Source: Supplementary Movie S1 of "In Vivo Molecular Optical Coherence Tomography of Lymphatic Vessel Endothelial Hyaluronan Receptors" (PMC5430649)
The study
The authors test whether optical coherence tomography (OCT) can image a specific protein, the lymphatic endothelial receptor LYVE-1, in the ears of living, anaesthetised BALB/c mice, using microbeads of about 1 µm as contrast agent.

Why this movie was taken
It follows one lymphatic capillary in a "Targeted" ear (label in frame). Biotinylated anti-LYVE-1 antibody was injected under the ear skin, then streptavidin-coated polystyrene beads 30 min later. A companion movie shows an ear given isotype control antibody. Single panel, a depth section through the ear. Grey level is backscattered light, with no fluorescence or stain; lymph is nearly transparent and so appears dark, while tissue and beads scatter strongly. Printed labels run from "Pre-MB" (before beads) to "Post-120min"; the study imaged at 5, 15, 30, 60, 90 and 120 min after beads, so this is probably a series of short recordings, not continuous filming. Frame interval and scale bar are not given.

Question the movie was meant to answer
After bead injection, where are beads seen relative to the lymphatic vessel, do they move, and how does this change over two hours?

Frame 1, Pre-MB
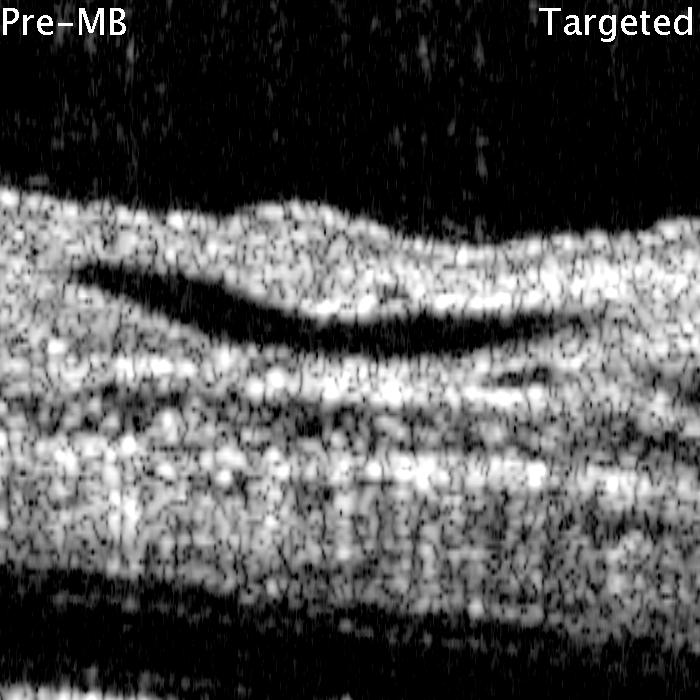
The initial lymphatic in this living mouse ear holds an open, fluid-filled lumen in the dermis, just beneath the epidermis. The lumen is almost free of scatter, as expected for clear lymph; a blood vessel would scatter from its red cells. It narrows at both ends, where the vessel either closes down or leaves the section plane. A small dark slit beneath one end may be a branch or a neighbouring lymphatic. The dimmer band deeper down is probably the ear cartilage, with the opposite skin below it.

In lymphatic capillaries generally, a single layer of overlapping endothelial cells, too thin to resolve here, admits interstitial fluid, particles and cells through flap-like junctions. When tissue fluid rises, anchoring filaments pull the wall open, so the injected antibody volume could be helping to distend this vessel, if it has already been given. These cells carry LYVE-1, a hyaluronan receptor, as do some tissue macrophages.

The experiment asks whether biotinylated anti-LYVE-1 lets streptavidin beads attach to this wall instead of drifting in lymph or draining away. No beads are present yet, so the bright spots in the surrounding dermis are native tissue scatter, and the empty lumen is the baseline.

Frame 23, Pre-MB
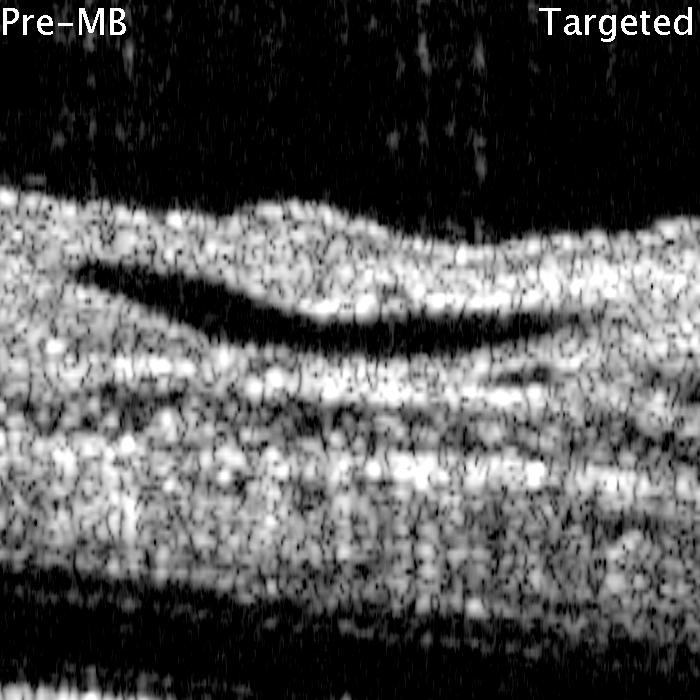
The lymphatic did not visibly change before beads: its lumen keeps the same calibre and tapered ends, its walls stay in place, and the small slit beneath it stays open. This steadiness fits an initial lymphatic, which in general lacks the smooth muscle that lets collecting vessels pump, although the recording may be too short to catch a slow contraction.

No scattering particle or cell crosses the lumen. That does not show that the lymph is standing still, because clear fluid carries nothing here to reveal its flow. The dermis above and just below the vessel keeps nearly all of its fine grain from frame to frame, apart from brief small jerks of the whole ear. Lasting flicker is confined mainly to a few narrow patches in the opposite skin, probably over blood vessels, where moving red cells would keep altering the interference pattern. Against this quiet baseline, new bright spots in the lumen or on its wall, and new flicker in or beneath the vessel, would be good signs of beads.

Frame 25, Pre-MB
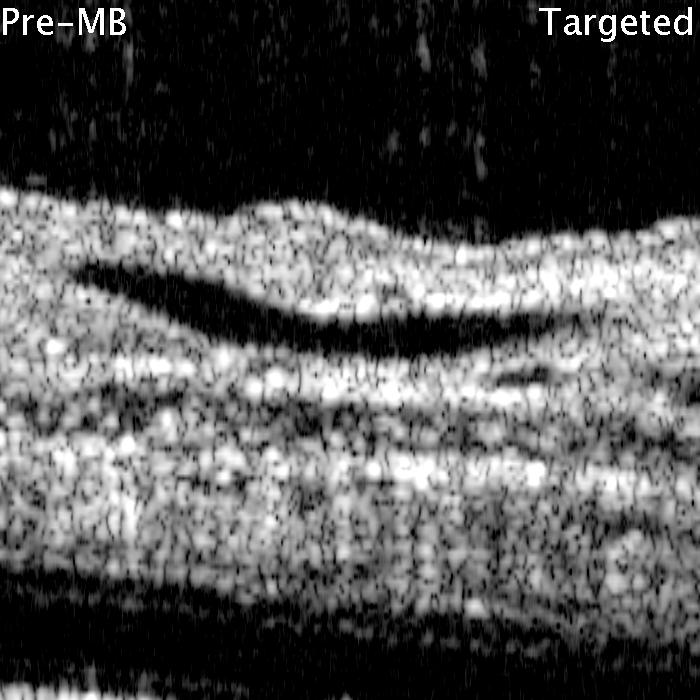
The lymphatic still shows no visible activity before the beads arrive: its walls keep the same spacing along the whole lumen, its tapered ends and the small slit beneath it stay as they were, and nothing that scatters light drifts through the lymph. A lumen that neither swells nor collapses suggests that fluid entry, outflow and the outward pull of the surrounding matrix are roughly balanced over this short recording, although a slow change in filling could go unseen.

What still varies is mainly the fine grain of those narrow patches in the opposite skin, probably blood flow, while the bright layers and the rounded structure there, possibly a hair follicle or gland, hold their places. The tissue directly beneath the lymphatic stays almost unchanged. The wall, the lumen and the tissue under it therefore all give a stable reference for judging bead arrival.

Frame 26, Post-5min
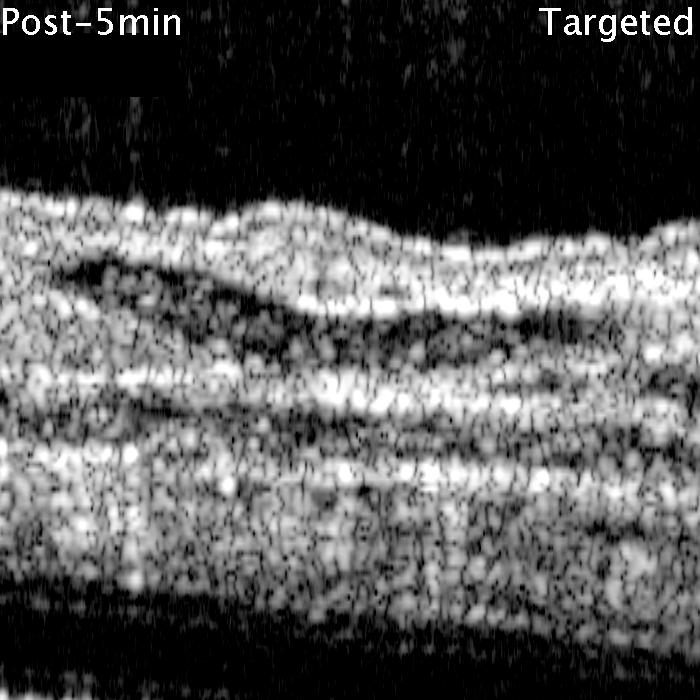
Beads have very probably entered the lymphatic by five minutes after injection: scattering material now fills most of a lumen that was clear before. Fluid injected under the skin raises local pressure, and in initial lymphatics this generally opens the flap-like endothelial junctions and drives fluid and particles inward, although needle damage could also have let beads in. The lumen looks slightly deeper, with its lower border displaced and blurred, which fits distension by that fluid or a small shift of the section plane. Leaked red cells could scatter too, but beads are the simpler explanation.

The scatter is denser toward the deep wall, while a clearer strip remains under the roof and at one tapered end. Uneven entry, settling or early LYVE-1 binding could each produce this, and a single view cannot separate attached from suspended beads. The small slit beneath has also partly filled, strengthening the idea that it is lymphatic.

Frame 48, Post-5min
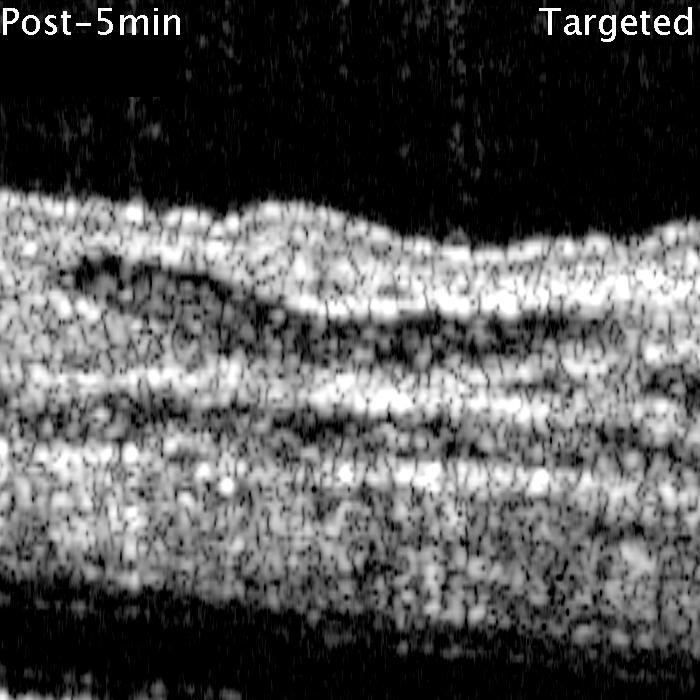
Lymph is carrying the beads along the vessel at five minutes. The grain of the bead-filled lumen advances from the tapered, sloping end, round the bend and toward the straight end, by roughly one bead-spot width per frame, and it does so throughout the recording. The skin over the vessel keeps its pattern, so movement of the ear does not explain this, and Brownian motion has no preferred direction. Pressure from the injected volume is the likeliest drive, since initial lymphatics generally lack muscle, though suction from a collecting vessel downstream could help. Without a frame interval the speed cannot be given.

The grain near the roof and near the deep wall moves along at about the same rate as mid-lumen, so most of these beads are free, and a visible layer of held beads is absent on both walls. A sparse layer would be hard to separate from the bright dermis. The clearer strip under the roof persists; settling is a weak explanation for it, since single polystyrene beads should sink only about ten micrometres in five minutes. Tissue beneath the vessel, quiet before beads, now flickers too. Moving scatterers are known to cast such flicker below a vessel in OCT (PMC8785979), so it need not mean that the tissue itself moves. The vessel keeps its calibre.

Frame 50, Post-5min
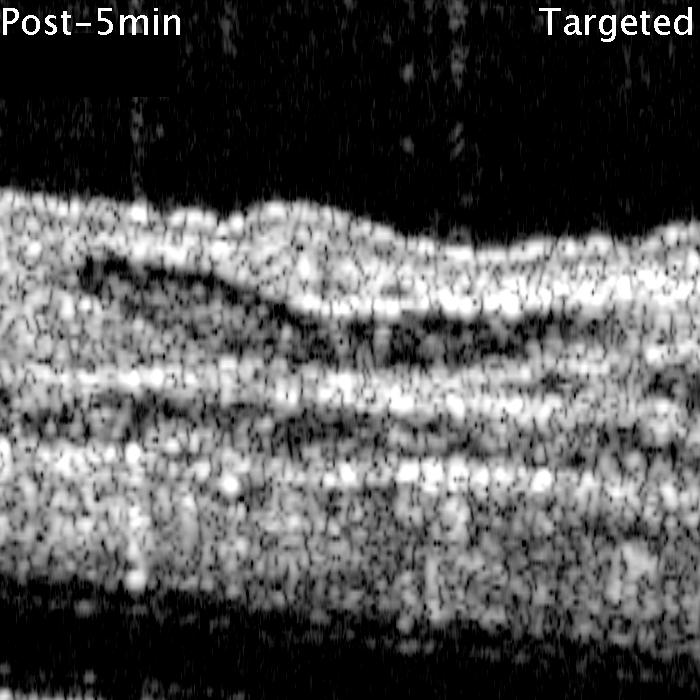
Lymph keeps moving through the bead-laden vessel, with no visible net entry, clearance or wall coating over this interval. The grain of the lumen again shifts toward the straight end, here somewhat less per frame than through most of the recording, perhaps because flow is easing for a moment. A small jerk of the whole ear comes at the end, but the flow remains after allowing for it.

The tissue deep to the vessel changes its grain as well. It was almost still before beads, while tissue beside and above the vessel stays still now, so this flicker is best read as the optical shadow of the moving beads and does not weaken the evidence that they flow.

The clearer strip beneath the roof and the denser deep side persist, and the vessel keeps its calibre. Because the denser side travels along with the rest, firm early retention by LYVE-1 is a poor explanation for it. Incomplete mixing of the entering bead suspension is likelier, and later timepoints should help decide whether any beads are held.

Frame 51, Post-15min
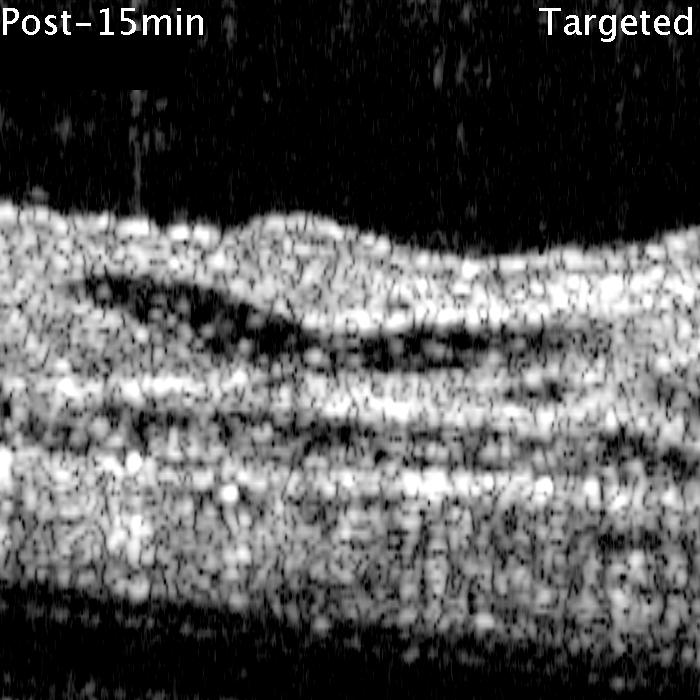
The lymphatic has lost much of its suspended bead load by 15 minutes: the haze that filled the lumen has thinned to nearly clear lymph with scattered, discrete spots, probably single beads or small clumps. The small slit beneath has darkened again too, so the change is not confined to one vessel. Drainage of the injected suspension toward collecting vessels is the likeliest cause, helped by clearer interstitial fluid entering and diluting it. The gap between recordings hides the flow itself, and a slightly different section could contribute.

The lumen also looks slightly shallower, consistent with injection pressure easing, although its lower border is hard to place where scatter remains densest along the deep side. Those beads could be held by anti-LYVE-1 on the endothelium, or simply lie there: settling, which I called weak at five minutes, could by now carry beads tens of micrometres if the ear lies flat. The roof shows no distinct new coating.

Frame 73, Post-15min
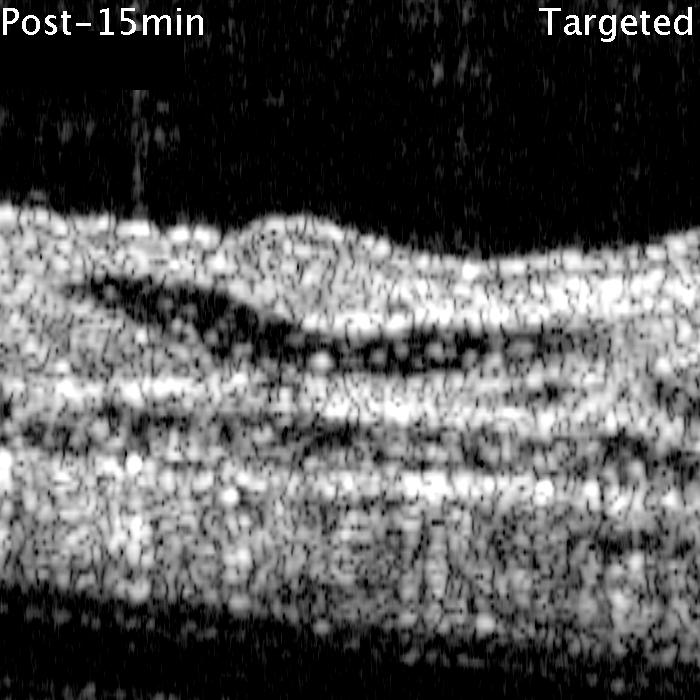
The lymphatic's remaining beads have almost stopped being carried along: instead of grain rushing through the lumen, discrete spots now keep their identity from frame to frame. They are not quite still. Many of those that can be followed, in the sloping and the straight parts alike, creep the same way as the flow at five minutes, by about half a spot width over the whole recording, while the walls stay put. That is roughly thirty times slower per frame, as expected if the injection pressure that drove the lymph has largely eased. Some spots fade and brighten as they creep, probably from interference between neighbouring beads.

The scatterer near the deep wall, where the lumen bends, shifts by about the same amount in the same direction and ends bright. A bead or clump held firmly by anti-LYVE-1 on the endothelium should not move with the others, so this one is more simply a bead or clump drifting close to the floor.

The vessel keeps its calibre and its overall bead load changes little, so the main clearance happened between recordings. The roof still shows no distinct coating.

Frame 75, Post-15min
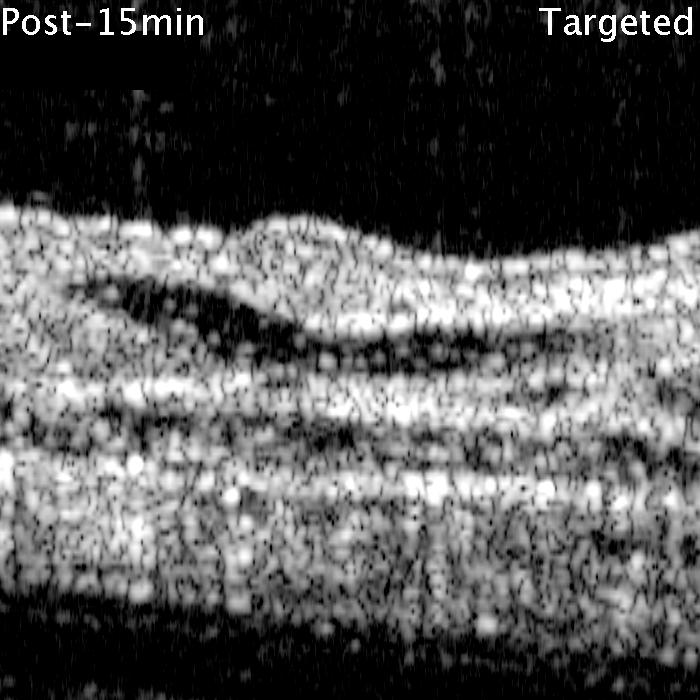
The lingering scatterer at the bend dims only moderately and edges slightly further along the vessel. The dimming comes as the whole ear makes a small jerk at the end of the interval, when the dermis and the opposite skin change their grain together. Similar jerks came earlier in this recording, about every ten frames, so the animal's breathing is the probable cause. The section then passes through slightly different tissue, and a bead or clump could fade without breaking up or leaving.

The other spots in the straight and sloping lumen also change brightness at this moment, so their fading is not evidence of departure either. If the jerks are breaths, each recording lasts only a few seconds, too short for Brownian motion to carry a 1 µm bead more than a micrometre or two. The slow shared creep is then more likely a residual lymph flow than diffusion.

The lymphatic keeps its calibre and a mostly clear lumen, with no distinct new coating on the roof. Retention by LYVE-1 remains unproven here; a scatterer that stayed put while its neighbours drifted would support it better.

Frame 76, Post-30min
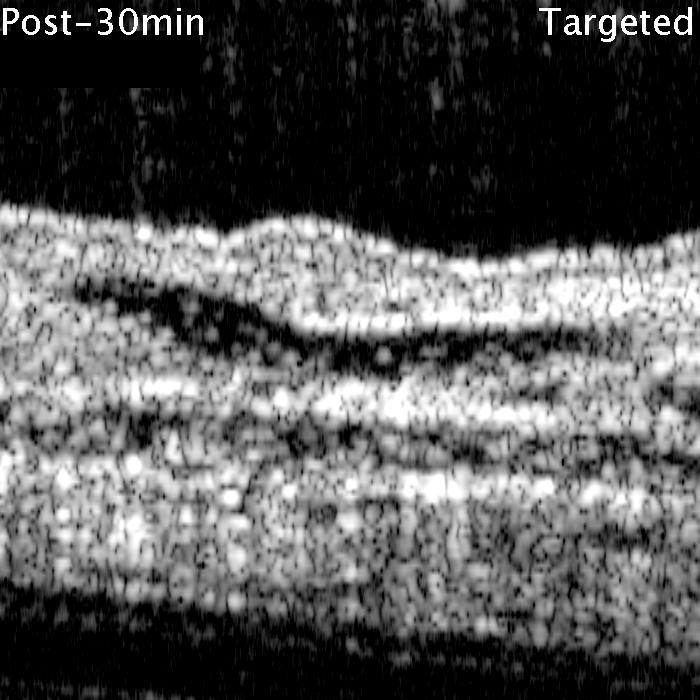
The lymphatic keeps a mostly clear lumen at 30 minutes, with clearly fewer distinct spots than at 15 minutes, most obviously in the straight part; in all, the beads that can be made out are down by nearly half. Slow washout or dilution would explain this, and the slow drift seen at 15 minutes is one way it could happen, though such sparse counts fluctuate. The fast clearance, between 5 and 15 minutes, has given way to a much slower phase.

The scatterer at the bend is no longer at its earlier place. A rounded spot now stands within the lumen farther along the straight part, surrounded by clear lymph. It could be the same clump displaced or another bead; the unrecorded gap prevents tracking. Several deep-tissue landmarks match, so the section is close to the earlier one, but a small offset could still hide a bead. This loss fits a bead that was never firmly attached there.

Spots still gather along the deep side of the sloping part, where retention or settling remains possible. The roof shows no distinct bead coat.

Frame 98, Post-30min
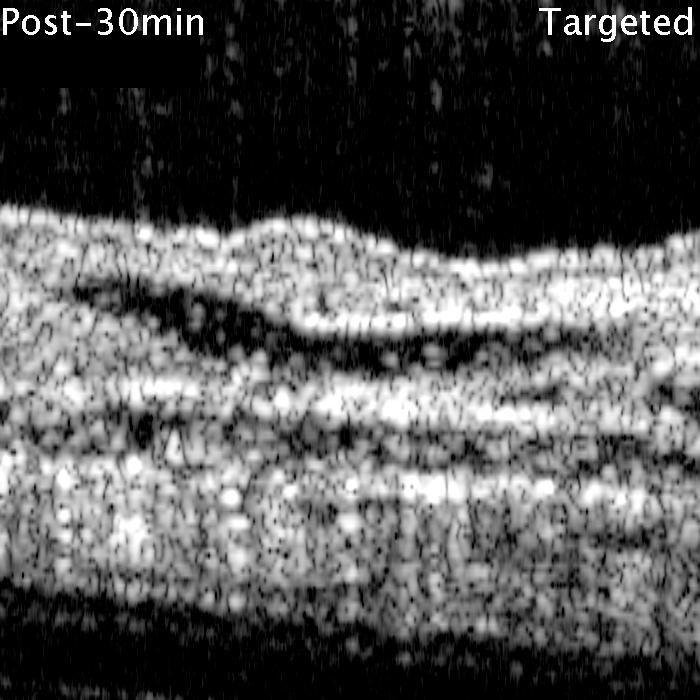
The lymphatic's remaining beads still creep along the vessel. The rounded scatterer in the straight part fades, returns strongly, then weakens again, and by the end it has moved on by about half a spot width. Its neighbour farther along and several spots in the sloping part shift by a similar amount, all toward the straight end, while the roof and floor of the vessel stay put. Shared movement in one direction fits a very slow lymph flow better than separate beads diffusing, and a bead firmly held by anti-LYVE-1 should not take part in it.

The fading does not mean that beads leave and return. The first scatterer dims gradually while the section is steady, which suggests interference between beads sharing one spot, or a clump turning. Its second weakening comes with another small jerk of the ear, probably a breath, which changes the section for a moment.

The vessel keeps its calibre and a mostly clear lumen, with no distinct roof coat.

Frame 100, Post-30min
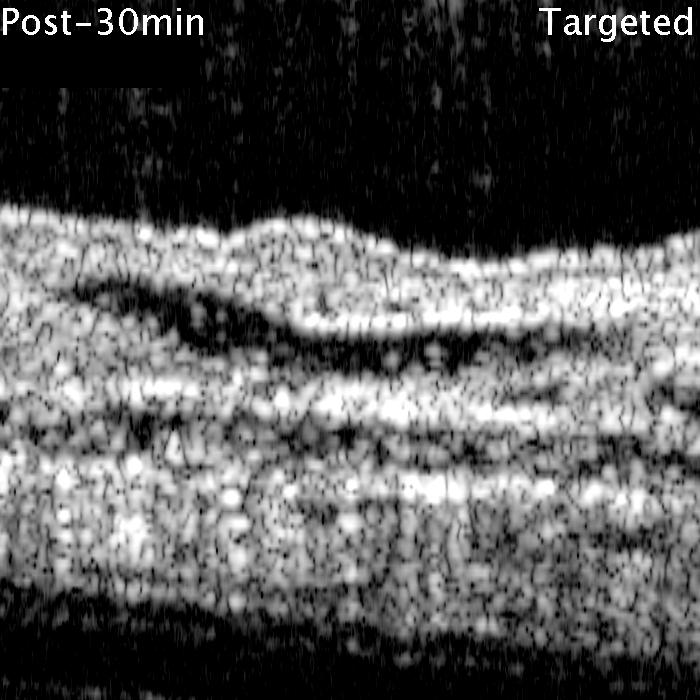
The lymphatic still holds a few beads or small clumps in an otherwise mostly clear lumen. In the straight part, the first scatterer remains visible after its weakening, and its neighbour is close to its own place. Two weaker spots in the sloping part also stay roughly where they were. Over so few frames this steadiness says little: the slow creep seen through this recording would move them by only a small fraction of a spot width.

The changes in brightness need not mean that beads come and go. If several beads share one resolved spot, movements of a fraction of a wavelength would change their interference. Because the spots have advanced together during this recording, they are more simply beads in very slowly moving lymph than beads attached to LYVE-1, although attachment of others, hidden against the bright dermis, remains possible.

The vessel keeps its calibre, and no distinct bead layer appears along the roof.

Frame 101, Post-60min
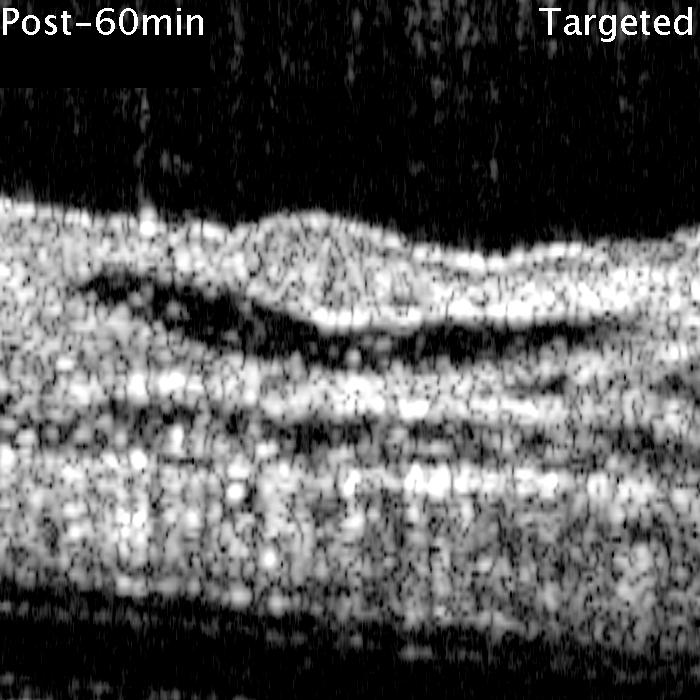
The lymphatic still holds a few beads at 60 minutes, but not at the sites seen at 30 minutes. Both scatterers in the straight part are gone from their places, and that stretch is now nearly clear; spots, probably beads or small clumps, lie nearer the bend, mostly toward the deep wall, and others stand within the sloping lumen. Their spacing differs from that of the earlier pair, so a simple sideways shift of the vessel does not explain them. Continued slow drift, with other beads arriving from upstream, could.

The section has probably also moved slightly: several deep landmarks match, but wedge-shaped detail, perhaps hair follicle, has appeared in the skin above the vessel. A bound bead on a side wall could therefore have been left out of view or brought into it.

The vessel keeps about the same calibre, and the number of distinct beads is about the same as at 30 minutes, so clearance is now slow, without visible collapse or refilling. The roof shows no distinct bead layer, and lasting LYVE-1 attachment remains unproven.

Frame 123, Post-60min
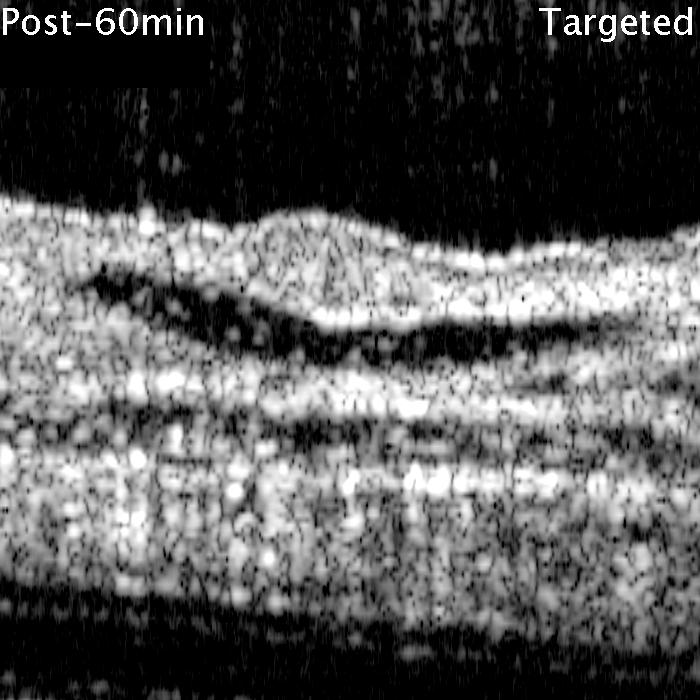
The lymphatic's beads have now come almost to rest. About ten spots keep their places through this recording, several of them standing in mid-lumen along the sloping part, and most shift by no more than a pixel or two, clearly less than the creep seen at 15 and 30 minutes. There is no visible net entry or clearance.

This fits nearly still lymph: initial lymphatics generally rely on tissue movement and pressure changes to propel their contents, and an anaesthetised ear provides little of either. Anti-LYVE-1 holding beads on the side walls of the vessel, which this section would show as mid-lumen, would look the same, and so would other sticking. This is the first recording in which the beads behave as held beads would, but stillness alone cannot separate attachment from lymph that has stopped.

Near the bend, the spot close to the deep wall weakens gradually without leaving its site. Small jerks of the ear recur about every ten frames, probably breaths, and the tissue returns to its place after each, so the offset I suspected arose between recordings. The vessel keeps its calibre, and the roof still shows no distinct bead layer.

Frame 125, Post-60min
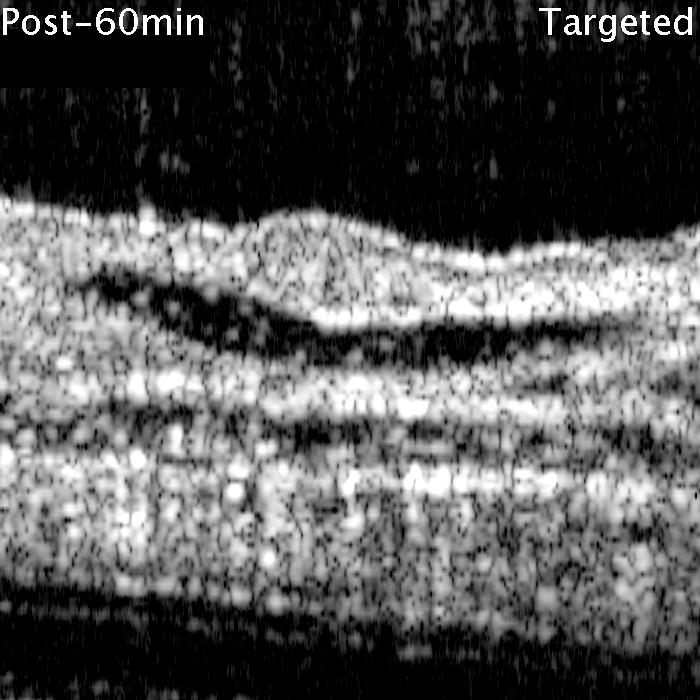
The lymphatic's sparse beads still show no net entry, clearance or directed travel. Near the bend, the spot beside the deep wall is again visible close to its earlier site, so its dimming did not mean it had left. In the sloping part, weak spots change, and scatter partly bridges the lumen near its tapered end. That may be a bead or small clump, but it is no stronger than the usual flicker. The straight part stays nearly clear, and the largest grain changes lie in the opposite skin, outside the vessel.

A 1 µm bead in still, watery fluid should diffuse roughly 20 µm in several minutes. If the lumen is only tens of micrometres deep, beads left since 15 minutes have probably had time to meet the endothelium. The lack of a distinct coat may therefore reflect early washout leaving few beads, or inefficient capture by anti-LYVE-1; a sparse bound layer could still hide against the bright dermis.

